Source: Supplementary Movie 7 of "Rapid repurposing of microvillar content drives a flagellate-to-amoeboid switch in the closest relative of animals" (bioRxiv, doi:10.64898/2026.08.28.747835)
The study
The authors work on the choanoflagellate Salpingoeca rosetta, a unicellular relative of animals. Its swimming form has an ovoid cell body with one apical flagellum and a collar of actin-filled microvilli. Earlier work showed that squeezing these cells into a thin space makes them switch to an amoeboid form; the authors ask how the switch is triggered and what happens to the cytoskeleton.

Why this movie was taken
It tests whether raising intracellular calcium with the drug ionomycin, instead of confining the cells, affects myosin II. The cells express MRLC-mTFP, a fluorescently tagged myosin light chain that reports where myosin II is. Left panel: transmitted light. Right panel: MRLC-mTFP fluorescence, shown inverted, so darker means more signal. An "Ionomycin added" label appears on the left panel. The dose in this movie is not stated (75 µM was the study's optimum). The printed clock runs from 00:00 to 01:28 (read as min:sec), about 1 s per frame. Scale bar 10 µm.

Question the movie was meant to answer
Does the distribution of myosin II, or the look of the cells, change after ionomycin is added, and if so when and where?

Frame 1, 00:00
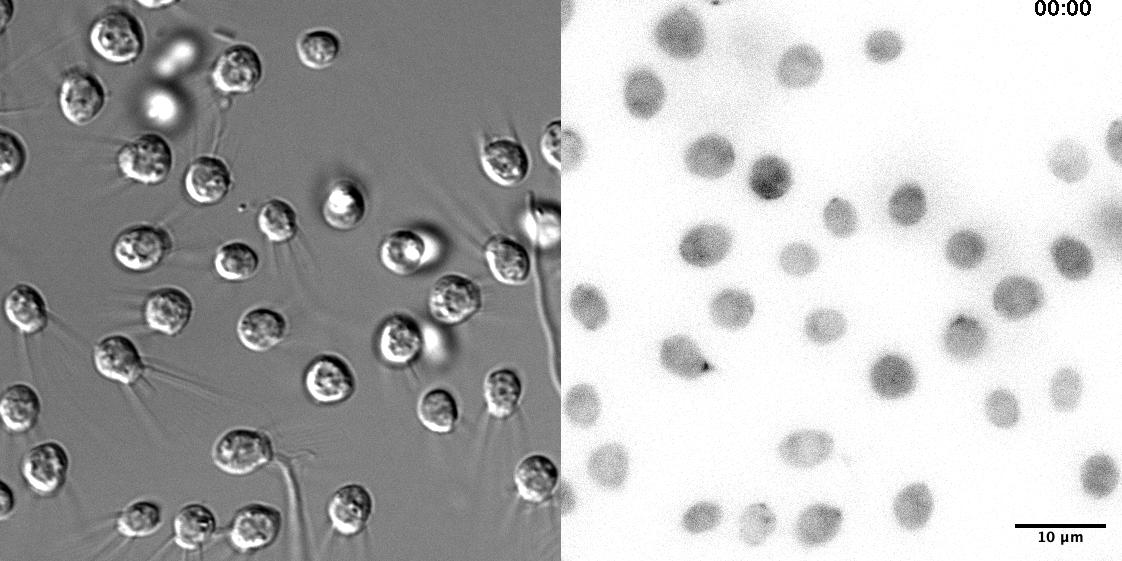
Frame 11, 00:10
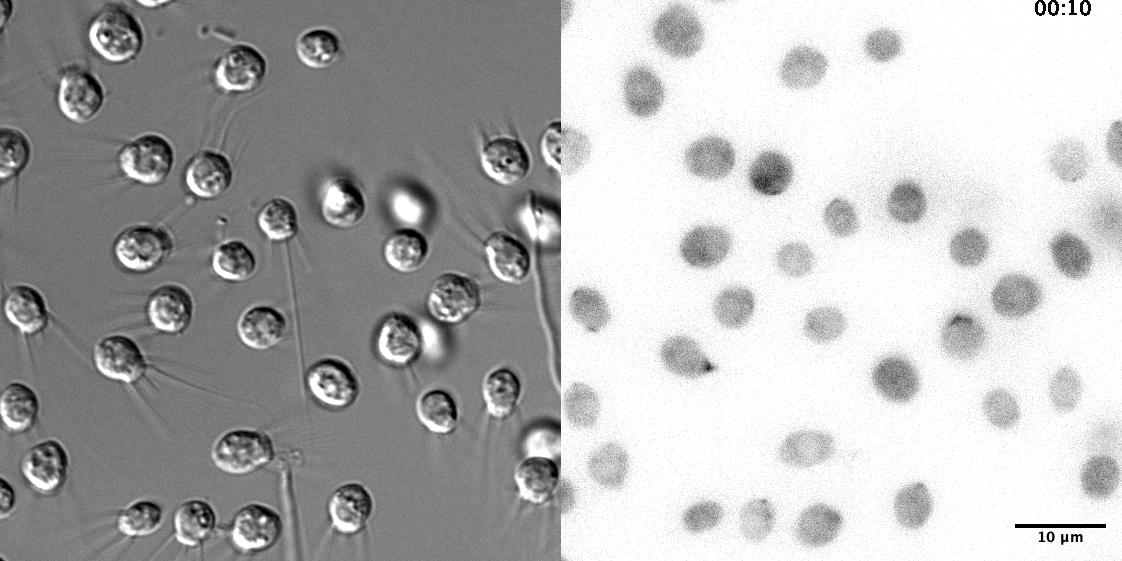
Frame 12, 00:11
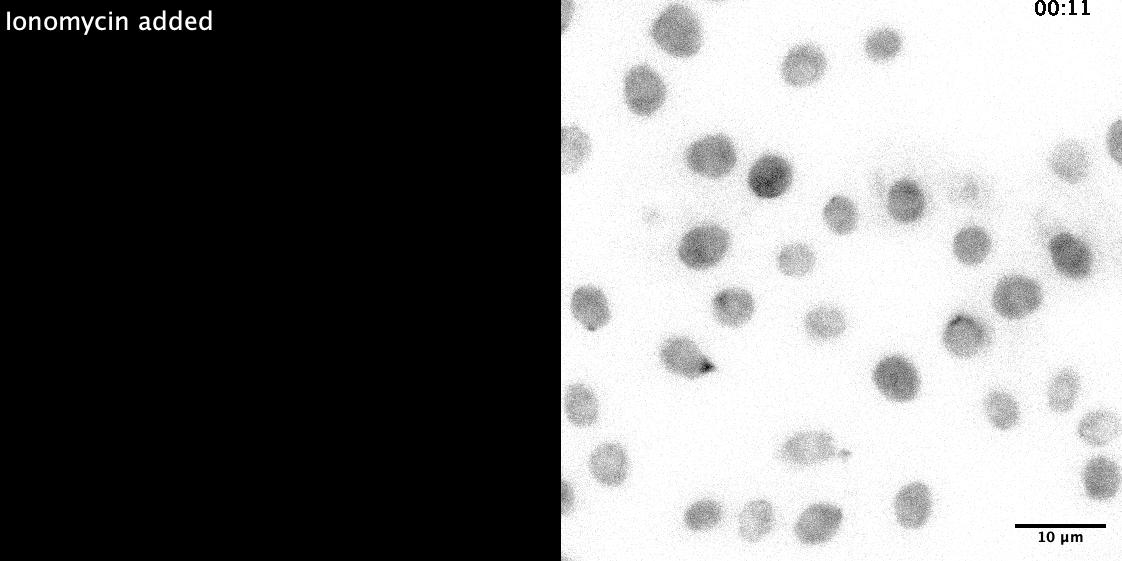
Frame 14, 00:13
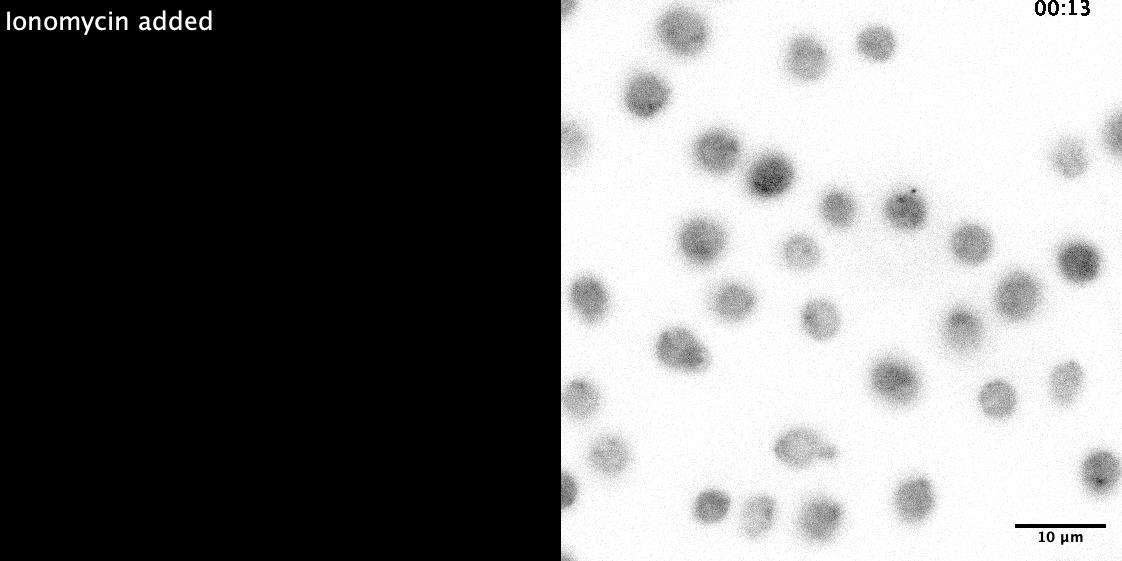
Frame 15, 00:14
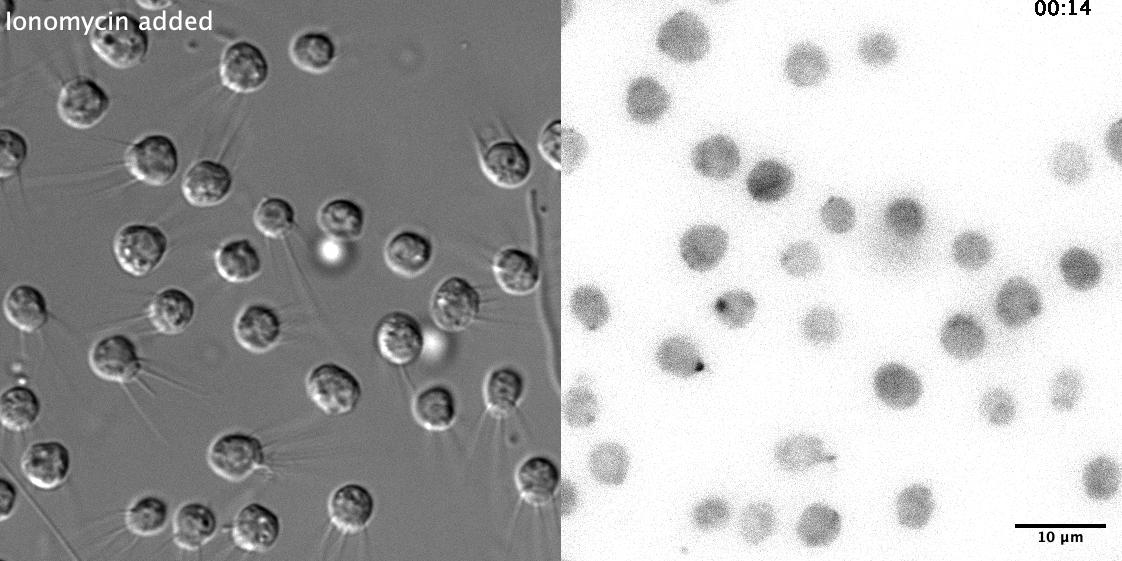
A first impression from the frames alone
One ovoid cell may pinch across its middle into two bodies while its pre-existing myosin arc condenses. Seen: before treatment there is one in-focus ovoid outline here with a process at its lower end. It elongates by about 00:24-00:32, gains a waist by about 00:34-00:40, and reads as two rounded bodies from about 00:45 to the end, each apparently smaller than the original. Over the same period the MRLC-mTFP arc becomes a compact, slightly star-shaped focus near the junction or in the upper body. My notes called this two overlapping cells, but the gradual waist on a single outline deserves reconsideration. Established: choanoflagellates normally divide lengthwise, and this waist lies across the axis marked by the process. Inference: calcium may have driven constriction at a site already loaded with myosin, or disturbed a cell that was already dividing. A second cell hidden above or below and sliding out remains a strong alternative, because the upper body is out of focus.

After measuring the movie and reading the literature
Drug-treated choanoflagellate seems to pinch at its myosin band
After a calcium-raising drug, one choanoflagellate of 27 tracked, which already had a myosin band near the end opposite its collar, came to look like two bodies while the band narrowed near the junction, but a second cell or an unfinished division hidden in depth cannot be ruled out.

The tests that would settle this cannot be run here: there is no depth stack, membrane or nuclear marker, or myosin inhibition. One cell versus two, and cause, therefore remain open.

What is seen, in 1 of 27 tracked cells, is this. An ovoid Salpingoeca rosetta cell with its process pointing down carries a curved myosin band near the opposite, presumably basal, end before treatment. Until about frame 24 only one outline is visible. It then lengthens, gains a waist by about frames 34-41, and from about frame 45 reads as two rounded bodies to the end. From frame 25 to 60 the fluorescent upper edge advances about 1.3 um while the band does not move. The band narrows from about 5.8 to 3.6 pixels, and the share of signal above the waist rises from 0.46 to 0.64. Before the drug, band and edge drift together. By eye, the lower body ends at about 0.7 of the original volume.

Some measurements go against a single cell. Total signal rose about 10% as the cell lengthened, while the field median stayed flat, then returned to baseline; a larger box rose about 20% and stayed up. The cell was already blurred at baseline. Two small cells would carry the same total. The band had begun to brighten slightly before the drug, and its final brightening is only fourth of 28.

Waists alone are ordinary after ionomycin. In Movie 4 at least three initially round cells become waisted or two-lobed, then round up again. Movies 5 and 6 show no clear case. In the present movie two other cells are notched or two-lobed, one with a myosin-rich notch edge and one with foci; neither had an obvious band beforehand. A cell with a bright focus before treatment did not pinch. So the counts do not support a rule that a pre-existing band sets the site.

The nearest paper I opened, the laboratory's 2021 study, already reports basal myosin patches in flagellates, fast condensation, and blebs that expand without myosin. The preprint's Fig. S5 shows round cells with foci. What is left is one lasting two-body shape with a narrowing band.

I favour one cell extruding a large lobe past its condensing basal patch, at about 55%; a hidden second cell is about 28%, and disturbed division about 15%. That the band is a ring, or drives the waist, is inference. This is a single, possibly extreme, example of known calcium-induced myosin condensation and shape change.

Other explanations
(1) Second cell already above or below, sliding or tilting into view (about 28%). For: upper body out of focus; baseline blur; about 10% transient signal rise in the disc and about 20% lasting in the larger box; small cells carry 66-90k units, so two would give the target's 138-140k; a hidden cell would already be summed by epifluorescence. Against: no second outline or collar seen in frames 1-24; lower body ends smaller than the original outline (by eye); signal per area 52, below many single cells; band stays fixed as the lobe passes. (2) Division under way, or recent sisters, disturbed by the drug (about 15%). For: strong band before the drug (third highest peak/median of 28) and two small lasting bodies. Against: band near one pole, no furrow and no lobe growth relative to the band before treatment, waist across the process axis although division is normally lengthwise (established knowledge), process retained. No nuclear marker. (3) Focus or drift artefact alone (about 2%): jump at frames 12-15, but change is progressive over frames 25-60.

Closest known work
PMC7895527 (Brunet 2021, opened, passages): same species and MRLC-mTFP reporter; basal cortical patches in unconfined flagellates, redistribution into foci and fibres in under a minute, blebs that expand without myosin. What is left as new: a lasting two-body shape with a narrowing pre-existing band after ionomycin, in one cell. Not opened, abstracts seen in search only: PMC4328143 (stable-bleb zebrafish cells, lasting polarised balloon shape from raised contractility), PMC8253594 (cofilin-1 at leader-bleb necks), PMC7349700 (unilateral myosin-II furrows in multinucleate Dictyostelium, genuine cytokinesis).

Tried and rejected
First crops were mis-centred on the cell that later swells; corrected in checks. Conserved total signal as proof of a single cell: rejected, because epifluorescence would include a hidden cell from frame 1 and because signal did rise about 10% for a time. Growth before the drug (upper edge -0.235 px/s): rejected, because the band drifts equally. Peak brightening as a special feature: rejected, fourth of 28. Automatic channel offset: too noisy to fix the focus exactly on the waist. The claim that the pre-existing band sets the pinch site was narrowed, since 2 other waisted or notched cells had no obvious band and a cell with a bright focus did not pinch.

